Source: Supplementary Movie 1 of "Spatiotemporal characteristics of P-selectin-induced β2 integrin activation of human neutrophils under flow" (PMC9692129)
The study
The authors isolate neutrophils from the blood of healthy volunteers, perfuse them through a parallel plate flow chamber whose floor is coated with adhesion proteins, and examine cell tethering, intracellular calcium and the state of β2 integrins under different wall shear stresses.

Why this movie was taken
It belongs to the calcium measurements on firmly adhered cells. Cells are loaded with the calcium dye Fluo-4 AM (green, brighter when intracellular calcium rises). Coatings in this experiment were P-selectin, ICAM-1 or GPIbα alone, or P-selectin plus ICAM-1 or GPIbα; cells on ICAM-1 or GPIbα alone were pretreated with Mg2+. Shear was static, 0.2, 0.6 or 2.0 dyne/cm2. The file caption does not say which coating or shear is shown, and the match to Movie 1 is inferred from file order and appearance. Single view, no labels. Images were acquired at 20 frames per second on an inverted fluorescence microscope, with observation up to 7 min; the movie's playback speed and scale are not stated.

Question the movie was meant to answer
Does intracellular calcium change in an adhered neutrophil under these conditions, and if so, when and how?

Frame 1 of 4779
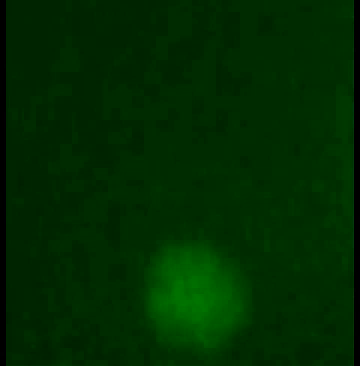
A single human neutrophil sits on the protein-coated floor of a flow chamber that stands in for an inflamed vessel wall. From other work, PSGL-1 on the neutrophil binds P-selectin and slows the cell, whereas the β2 integrins LFA-1 and Mac-1 hold it firmly, LFA-1 and Mac-1 through ICAM-1 and Mac-1 also through platelet GPIbα. Ligand binding, with force from the flow pulling on those bonds, can signal through Src-family and Syk kinases to PLCγ, and the IP3 this produces releases calcium from the endoplasmic reticulum. Whether entry follows seems to depend on the ligand: force on LFA-1 bonds is linked to Orai1 (PMC6279920), but on P-selectin under flow blocking membrane calcium channels left the response intact, pointing to stores (PMC5291781). Raised calcium supports stronger integrin adhesion, actin remodelling and spreading. Fluo-4 in the cytosol reports that calcium, so the experiment asks whether adhesion and shear trigger a rise, and after what delay.

At this moment the neutrophil is probably near rest: its Fluo-4 signal is modest, only about twice the background, and fills the cell without a distinct hot spot. The cell is roughly round, with no clear lamellipodium or trailing tail, so it has not visibly spread or polarised, though the blurred edge could hide fine protrusions. Dye loading also sets brightness, so this frame is only the reference for later changes; the coating and shear are unknown.

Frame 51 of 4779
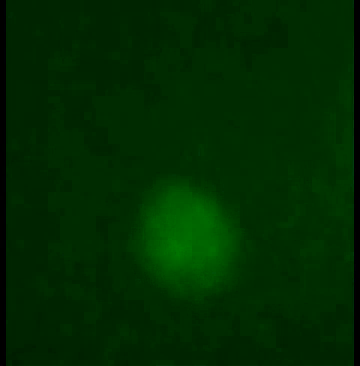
The neutrophil is probably not yet firmly arrested, because it shifts by roughly two-thirds of its own diameter along one main direction, in steps separated by pauses. That pattern fits slow rolling, or slipping on a few bonds: trailing PSGL-1–P-selectin bonds break under drag, the cell lurches forward, and new bonds hold it briefly. This would imply a P-selectin coating, which is unconfirmed. Active crawling is less likely if playback is near real time, since the cell forms no clear leading edge or tail. With no fixed landmark on the floor, a stage shift could produce the same displacement.

Calcium shows no sustained rise: Fluo-4 stays close to its starting level, and its small changes in pattern come and go. Any bonds formed so far have therefore not triggered a detectable global calcium response. The first note's picture of a cell simply sitting in place needs revising: it may still be moving over the coating.

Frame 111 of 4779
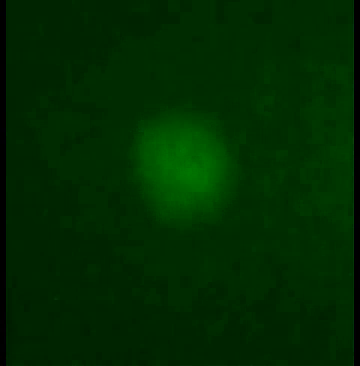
The neutrophil's calcium stays near its starting level: whole-cell Fluo-4 shows no sustained rise, and the brighter patch shifts too inconsistently to count as a local calcium release. If a P-selectin or integrin ligand is engaged, the signal has not yet visibly reached the stage of store release, with or without entry, or it stays below what Fluo-4 resolves here.

The cell moves about four-fifths of its diameter further along the same line, but not steadily: it jumps forward, slips back about a tenth of its length, creeps forward, then jumps again. Rolling under constant drag should not reverse, so this weakens the earlier rolling interpretation. A loosely held cell rocking on its bonds or tethers as flow fluctuates could do this, and so could stage adjustment, with no floor landmark to separate them. The outline stays rounded with no lasting protrusion, so crawling remains unlikely and there is no sign of calcium-supported spreading.

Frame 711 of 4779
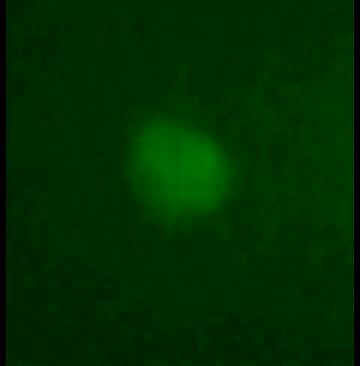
The neutrophil now appears firmly held: its centre stays within about a tenth of a cell diameter, without the earlier lurches and reversals. Enough bonds probably now share the drag, whether β2 integrins or many PSGL-1–P-selectin bonds, although a stage that has simply stopped moving would look similar. If playback is real time, this hold lasts about 30 s.

Fluo-4 still shows no sustained rise, so staying in place has not by itself produced a detectable global calcium response. Its uneven distribution more likely reflects cell thickness and dye-excluding organelles than local calcium release.

The cell's outline does change. A shallow indentation appears on one flank midway, the contour becomes angular, and by the end the cell is wider, with a dimmer flank opposite a brighter, better-defined side. This probably reflects cortical actin remodelling at near-resting calcium, though tilting or defocus could contribute. With little net enlargement and no persistent leading edge, it is not clear spreading or crawling.

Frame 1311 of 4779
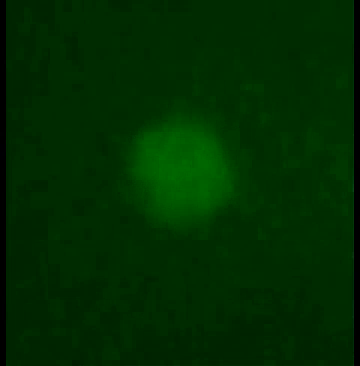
The neutrophil stays held at the same spot with its calcium still near rest, and it appears to be starting to flatten. Its centre barely moves and the earlier lurching does not return, so the bonds holding it, whichever they are, appear stable. If playback is real time, the cell has now been held for about 60 s without a detectable global calcium response, so prolonged contact alone has not been enough to trigger visible store release or entry.

Fluo-4 over the cell's centre drifts down by about a tenth, and the brighter side seen earlier fades until the signal is more even. Over the same time the footprint widens by some 5%, about a tenth in area, and the total signal summed over the cell does not fall. The same dye spread through a thinner, wider cell explains this better than bleaching or a fall in calcium.

The contour keeps changing subtly, with blunt corners that shift rather than grow. Modest cortical actin activity with slow spreading could do this; focus drift is possible, but the edge becomes slightly crisper rather than softer. The loss of the bright-dim asymmetry argues against reading it as the start of stable polarisation.

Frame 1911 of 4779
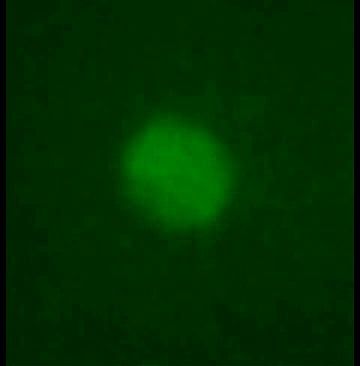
The neutrophil's cytosolic calcium is probably beginning to rise, slowly and modestly, while the cell stays held in place. Fluo-4 changes little for the first several seconds, starts to creep up about a quarter of the way through, and by the end is roughly 40% brighter above background. The surroundings do not brighten with it, which argues against stronger illumination, and bleaching would act the other way. If playback is real time, the onset is about 72–75 s in and the climb takes some 20 s. That is slower than an abrupt IP3-driven release, so weak store release or gradual entry fits better, though neither can be identified here.

The signal brightens across most of the cell, leaving one flank dimmer, perhaps because the cell is thinner there or organelles exclude dye. The cell also goes on spreading: its footprint grows by roughly 10–15% in area, much of it early, as the calcium signal first lifts. The edge is no softer, so defocus is an unlikely cause. The cell becomes slightly oval and widens all round without a lamellipodium, so this is flattening onto the coating rather than polarised crawling. The order, slow widening first and then the calcium rise, means calcium cannot have started the spreading, although it may help it along.

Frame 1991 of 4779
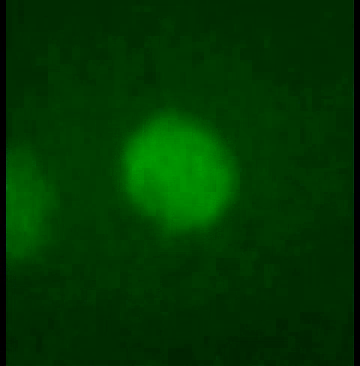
The held neutrophil's calcium is probably still climbing: Fluo-4 brightens gradually across the cell, ending roughly a fifth higher above background over what would be 4 s in real time. Continued store release or Orai1 entry would fit, with no sharp spike. The surroundings brighten slightly too, so scattered light or illumination may add to the rise. The dimmer flank persists and its indentation becomes more distinct, but no lamellipodium forms.

A second, blurrier neutrophil passes alongside, moving about one cell diameter in roughly 0.65 s if playback is real time, while the first stays put. That relative motion is the best evidence so far that the first cell is attached and the fluid is probably moving; a stage shift would have moved both. The passing cell could be rolling or drifting slowly above the floor. It makes no visible contact and appears after the calcium rise began, so it is unlikely to have triggered it.

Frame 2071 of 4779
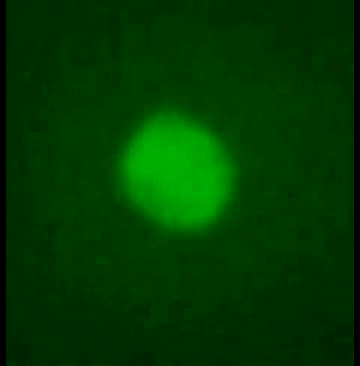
The held neutrophil's calcium rise is speeding up. Fluo-4 climbs through most of the interval and ends about 30% higher above background, over what would be 4 s in real time, against a gain of some 40% over about 20 s when the rise began. The surroundings brighten far less, so illumination cannot account for it. Acceleration suggests positive feedback: calcium may be sensitising IP3 receptors to release more, or emptying stores may be opening Orai1 through STIM1. Fluo-4 cannot separate these, and it shows no wave or local starting point.

The dimmer flank brightens too and its indentation smooths out, so the signal becomes nearly cell-wide. This could be calcium equilibrating through the cytosol together with a small cortical change. The footprint grows by about 5% in area with no lamellipodium, so the cell goes on flattening gradually as calcium climbs steeply.

The first passing neutrophil leaves early without contact, and a second, fainter one appears briefly on the same side, more than a cell diameter away, and is gone within about half a second. The rise runs smoothly through both, further evidence that passers-by are not the cause.

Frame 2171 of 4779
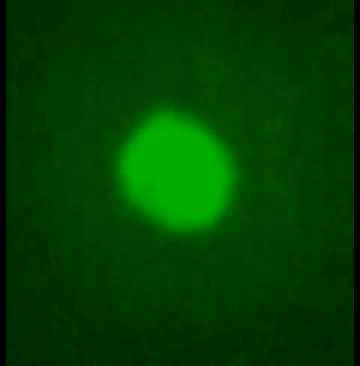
The held neutrophil's calcium is probably still rising. The remaining dimmer parts of the cell fill in with Fluo-4 signal over what would be 5 s in real time, the indented flank last. That flank lags throughout, which fits a thinner or organelle-rich region reaching the same brightness later, rather than calcium spreading as a wave from the opposite side.

About half of the cell now sits at one flat maximum, so the recording is clipped, and Fluo-4 can no longer show whether calcium is levelling off or still climbing. The brightest region was already near this ceiling at the last note, so the evening-out described there was partly clipping rather than calcium equilibrating. The surroundings brighten modestly, most likely as light scattered from a brighter cell, though illumination could add to it.

Continued store release, with or without Orai1 entry, would sustain such a rise. The cell stays in place while its footprint grows by roughly another tenth in area, so its fastest widening so far comes as calcium nears its maximum. That fits calcium-supported actin remodelling and spreading, although clipping may exaggerate the gain. The widening is even around the cell, with no lamellipodium.

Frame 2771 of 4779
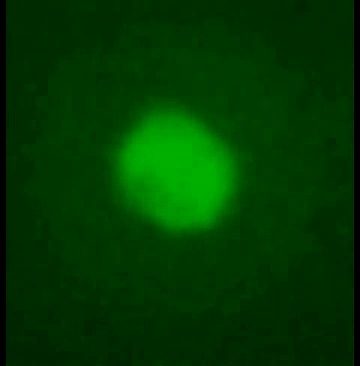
The held neutrophil's calcium has probably passed its peak and settled onto a high, slowly falling plateau. Within what would be 5 s in real time, Fluo-4 on the previously indented flank starts to drop below the recording ceiling. That dimmer region then broadens unevenly over about 30 s, while much of the cell stays at or near the ceiling and far brighter than at rest. The peak therefore probably came close to the last note, although clipping hides its height and exact time.

In other work Orai1 entry can sustain such plateaus while SERCA and PMCA pumps remove calcium, but on P-selectin under flow the response did not need entry (PMC5291781), so continuing store release against the pumps is as likely. Bleaching or slight defocus could add to the decline.

The cell stops widening but keeps its enlarged footprint, so the spreading gained during the rise is held while calcium stays high. A lobed, bright body larger than the cell, perhaps a clump of cells or debris, comes alongside: it edges forward, slips back out of view, then about 2 s later a similar body sweeps past without visible contact. The held cell does not move with it, so the reversal is not a stage shift; the flow near the floor probably fluctuates, or the clump rocks on a tether.

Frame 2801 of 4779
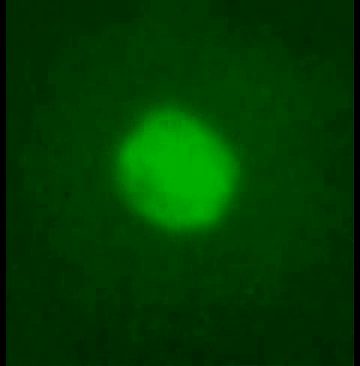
The held neutrophil's calcium stays on its high plateau, with no resolvable change over what would be 1.5 s in real time. Much of the cell remains near the recording ceiling, so small changes there could be hidden. The unclipped flank varies without a clear further fall or a new rise. A slow balance between calcium supply and pump removal, as proposed earlier, would be expected to look flat over so short a time, so this interval neither supports nor weakens that idea.

The dimmer flank stays in the same part of the cell while its exact pattern flickers. That persistence fits a thinner or organelle-rich region better than a travelling calcium wave, although a standing local difference in calcium cannot be excluded.

The cell remains anchored and keeps the wider footprint it gained during the rise; its corners sharpen and soften without lasting advance. High calcium is therefore holding a modestly spread cell, not driving further spreading or a lamellipodium at this moment.

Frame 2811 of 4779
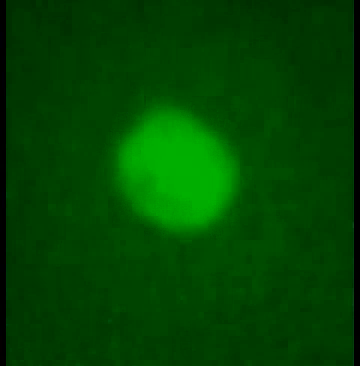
The held neutrophil's calcium probably has not changed over what would be 0.5 s in real time. Its unclipped flank looks slightly brighter in Fluo-4, but the cell-free surroundings brighten at least as much, across the whole field and within the first half of the interval. A real calcium rise would lift the cell well above its background, as it did during the earlier climb. Light added to the entire field fits better, perhaps from a dye-loaded neutrophil passing out of focus or out of view, or from a change in illumination; no such cell is visible here. Much of the cell remains near the recording ceiling, so a small rise there cannot be excluded.

The dimmer flank keeps its place, and the cell stays anchored. One angular corner softens into a rounder contour, within the flicker noted before, so there is no further spreading and no lamellipodium.

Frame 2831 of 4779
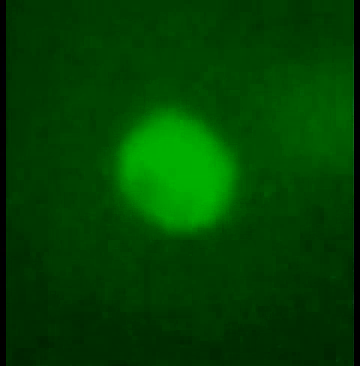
The held neutrophil's calcium stays on its high plateau over what would be 1 s in real time. Its flank brightens to the recording ceiling for a moment, but only while bright, blurred material overlaps one end of the cell and extends beyond it, with a fainter patch on another side. The dimmer flank is back once that clears, within 0.5 s, so the extra signal was probably light from one or more passing dye-loaded neutrophils rather than a calcium spike.

The blur and quick disappearance fit cells carried above the floor, faster than the earlier passer-by. Overlap cannot show whether they touched, but the held cell keeps its position and outline, with no sign of capture, dislodging or spreading. Its bonds evidently withstood any disturbance.

Another faint blur then appears to one side, well clear of the cell. This traffic strengthens the earlier explanation of the field-wide brightening as light from nearby cells, and suggests that flow continues.

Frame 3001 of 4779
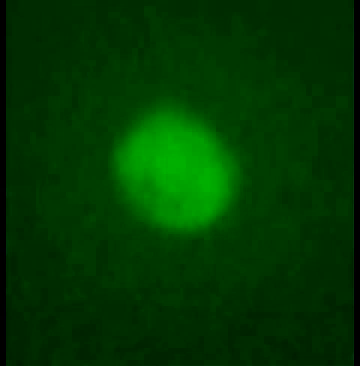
The held neutrophil's calcium is probably still easing down from its plateau, though it remains far above rest. Over what would be 8.5 s in real time, more of the cell drops below the recording ceiling: the end next to the dimmer flank loses its flat maximum, and the flank itself becomes darker and more mottled, while a central band stays brightest. Part of the fall comes within the first 1.5 s, as the blurred passer-by leaves and the whole field dims, so that step is mostly lost stray light. The smaller, uneven decline afterwards occurs against nearly steady surroundings, which fits pumps slightly outpacing store release or entry, but bleaching or slight defocus could also contribute, since the edge looks softer.

The mottling probably shows organelles and thickness differences re-emerging as clipping eases, rather than local calcium signals. The cell stays anchored at its enlarged size and its corners shift without advance, so there is no further spreading and no lamellipodium.

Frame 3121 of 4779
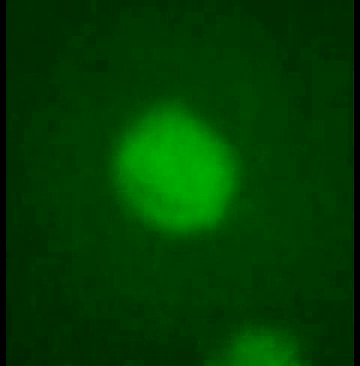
The held neutrophil's calcium is still high, well above rest, and edges down by only about 5% over what would be 6 s in real time. Fluo-4 remains brightest through the central band and dimmer on the same flank, whose mottling flickers without a trend. So slow a decline fits calcium supply nearly matching pump removal; Fluo-4 cannot show which channels or pumps are responsible.

The cell remains anchored with the same footprint. One side flattens and a corner sharpens by the end, but this is within its earlier contour flicker, so there is no further spreading and no lamellipodium.

A second, blurrier neutrophil comes into view within the last second, more than a cell diameter away. Its Fluo-4 signal is dimmer, perhaps because its calcium is closer to rest, though defocus, partial view and dye loading could explain that too. The surroundings brighten slightly as it arrives, probably with its stray light. Whether it is rolling or drifting cannot yet be judged.

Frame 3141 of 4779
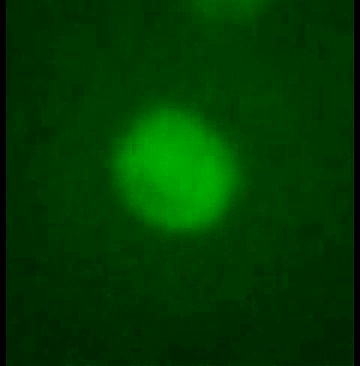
The held neutrophil stays anchored and its calcium stays high while the second neutrophil sweeps past. The passer-by covers about three cell diameters in well under a second if playback is real time, overlapping the held cell's edge midway, and is already leaving at the far side. It travels several times faster than the first passer-by, in the same direction, and advances at about the same pace throughout. Such speed suits a cell carried by flow close to the floor better than steady slow rolling, and nothing shows it stopping or tethering.

Fluo-4 brightens on the overlapped side and returns once the passer-by leaves, so this was probably added light rather than a calcium spike. Blur prevents judging whether they touched; if they did, the contact neither dislodged the held cell nor produced a visible lasting calcium response. The dimmer flank looks slightly darker afterwards, within its earlier flicker, and the sharp corner rounds off without spreading.

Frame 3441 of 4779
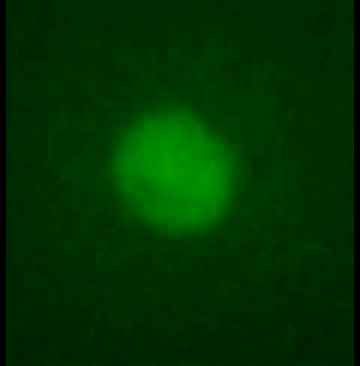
The held neutrophil's calcium is probably now coming down from its plateau. Fluo-4 dims gradually across the whole cell, losing about 15% of its signal above background over what would be 15 s in real time. The central band that had stayed at or near the recording ceiling drops clearly below it, so the fall is no longer hidden by clipping. The signal remains well above rest and shows no rebound or oscillation. SERCA and PMCA pumps outpacing supply would fit, perhaps because store release fades or refilling stores let STIM1 close Orai1, though Fluo-4 cannot test that. The surroundings dim slightly, partly as the passer-by's light is lost; the cell keeps fading afterwards, but bleaching or slight defocus could contribute.

The second neutrophil is gone within a fraction of a second, carried straight through rather than captured. The held cell stays anchored, and keeps its enlarged footprint, as calcium falls. A small blunt bulge appears at one edge and is lost, and another side then flattens: modest cortical activity or focus drift, not further spreading.

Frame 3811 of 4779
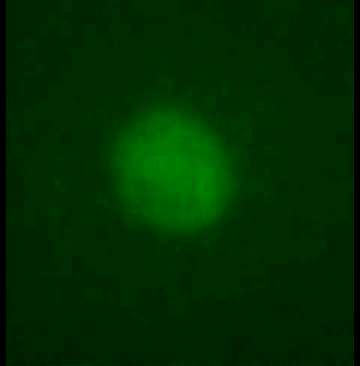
The held neutrophil's calcium is probably still falling, slowly and without oscillation or a second spike. Over what would be 18.5 s in real time, Fluo-4 loses roughly a fifth of its signal above background, at a nearly even rate. Pumps continuing to outpace a shrinking calcium supply, from stores or entry, would produce this, as would fading IP3 signalling upstream.

The surroundings also darken, particularly near the end, so part of that last step is probably lost illumination or scattered light. Bleaching and a softening edge could add to the decline. These effects also make it uncertain how far calcium still is from rest, since brightness can no longer be compared directly with the start.

The same flank stays dimmer as the whole cell fades, which again fits thickness or organelles rather than a local calcium signal. The cell remains anchored, so its bonds outlast the peak. A shallow indentation on one side smooths out, and the footprint neither grows nor shrinks back, so the earlier spreading outlasts the high calcium; no lamellipodium forms.

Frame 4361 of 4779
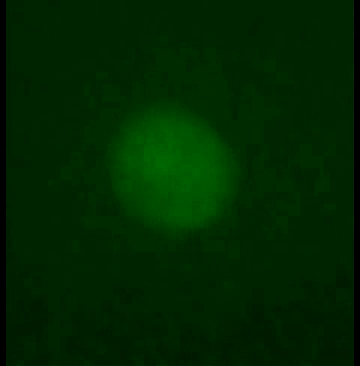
The held neutrophil's calcium is probably almost back to rest. Fluo-4 loses about a quarter of its signal above background over what would be 27.5 s in real time, fading steadily across the whole cell without a rebound, oscillation or wave, and its brightness above background is now about what it was at the start. Because the cell is wider, its summed signal is still some 15–20% above the level before the rise. Pumps continuing to outpace a declining supply would produce this smooth tail. Bleaching contributes to an unknown extent, as may dye leakage, but the cell's total signal did not fall over a longer period before its calcium rose, so bleaching alone is a weak explanation. The surroundings darken only a little.

The pattern inside the cell flattens as it fades: the dimmer flank becomes hard to distinguish by the end. A weaker signal makes thickness and organelle contrast less visible, so this need not mean that calcium has evened out.

The neutrophil stays anchored more than 100 s after its peak, if playback is real time, so its attachment does not visibly depend on peak calcium. Its outline ends rounder but no larger than during the plateau, and no lamellipodium forms.

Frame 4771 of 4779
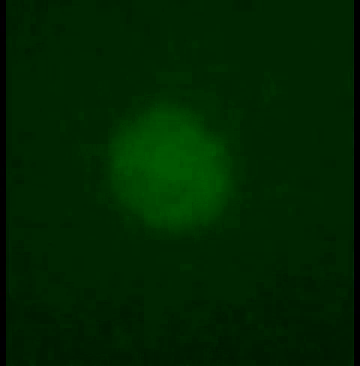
The held neutrophil's calcium is probably still easing toward rest, now in a shallow tail. Fluo-4 loses about 15% of its signal above background over what would be 20.5 s in real time, with no rebound or second spike. Pumps clearing the last excess calcium would fit, but a change this small and slow could also be largely bleaching. The cell ends dimmer per unit area than it began, yet wider, and its summed signal is close to the level before the rise, which fits a near-complete return to rest without proving it.

A dimmer patch becomes visible on one flank partway through and persists, which supports the last note's caution that the earlier flattening did not mean calcium had evened out. The cell stays anchored; a shallow notch appears at its edge by the end, but the footprint neither grows nor retracts and no lamellipodium forms.

Overall, this neutrophil shows one calcium transient: a lag of roughly 75 s, an accelerating rise over some 30 s, then a plateau and slow decline, assuming real-time playback. Alongside it the cell flattened to a footprint about a fifth wider, starting before the rise and finishing near the peak. Adhesion could have triggered both, but with coating and shear unknown and no control cell, the movie cannot establish the cause.

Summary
A neutrophil held on adhesion proteins can signal through its bonds to PLCγ. In other work, store release then raises calcium, with Orai1 entry joining when LFA-1 is pulled (PMC6279920) but apparently not needed on P-selectin (PMC5291781), and pumps clear it. Assuming real-time playback, this neutrophil lurches about one and a half diameters over the first 5–6 s, then stays anchored through the end at about 239 s. The lurches follow the direction in which other cells later pass, so drag is a likely cause, though stage movement could explain them. Fluo-4 stays near its starting level until about 72–75 s, climbs slowly, then accelerates to the recording ceiling by about 105–110 s. A high, slowly falling plateau lasts to about 155 s, followed by a smooth decline without a second spike. Meanwhile the cell flattens: its footprint becomes roughly a fifth wider, beginning before the rise, finishing near the peak and persisting to the end. The final signal is lower per unit area than at the start, but summed over the wider cell it is about equal, so calcium probably returns close to rest. Other cells and a lobed clump pass, mainly at about 98–103, 120–125, 141 and 156 s, all swept the same way, without dislodging the held cell, evidence that it is attached and that flow continues. No lamellipodium forms.

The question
Partly answered. Intracellular calcium very probably does rise in this adhered neutrophil: once, across the whole cell, after a delay. Little changes through frame 1311, the rise begins around frames 1450–1500 and is visible by 1911, it is steepest around 2050, and about half of the cell is clipped by 2171. The plateau shows in frames 2801 and 3121, and the decline runs from about 3141 to 4771. The steep phase begins roughly 90 s after the cell stops lurching, close to the 75–100 s delays reported for neutrophils on P-selectin under flow (PMC5291781), although that does not identify this coating. The surroundings brighten far less, so illumination is an unlikely cause. Clipping hides the peak, bleaching is not separately measured, and playback speed is unstated. With coating and shear unknown and no control cell, the movie cannot say what triggered the rise.

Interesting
First, calcium rises slowly and then accelerates after a long lag. Signalling may have to accumulate to a threshold before IP3 receptors or Orai1 reinforce it. The shape is fairly secure, the mechanism a guess. Calcium-free medium, Orai1 or Syk inhibitors, and unclipped recordings timed from first contact would test it.

Second, the cell spreads modestly around the calcium signal. Widening starts slowly at near-resting calcium, is fastest as calcium nears its maximum, then stops, and it does not reverse as calcium falls. The enlargement is fairly secure: it persists when the cell is again as dim as at the start and comes without edge blurring during the rise. The order suggests that calcium speeds spreading rather than starting it, which is a guess; in mouse neutrophils, loss of STIM1/2 prevents adhesion-induced calcium elevations and impairs spreading (PMC11927589). Interference reflection imaging of the contact area, with calcium buffering and integrin-blocking antibodies, would test this.

Third, one flank stays dimmer through most of the rise and fall. Organelles or a thinner region probably exclude dye, but a standing calcium difference remains possible, with low to moderate confidence either way. A ratiometric dye with nuclear and membrane labels, imaged confocally, would separate them.

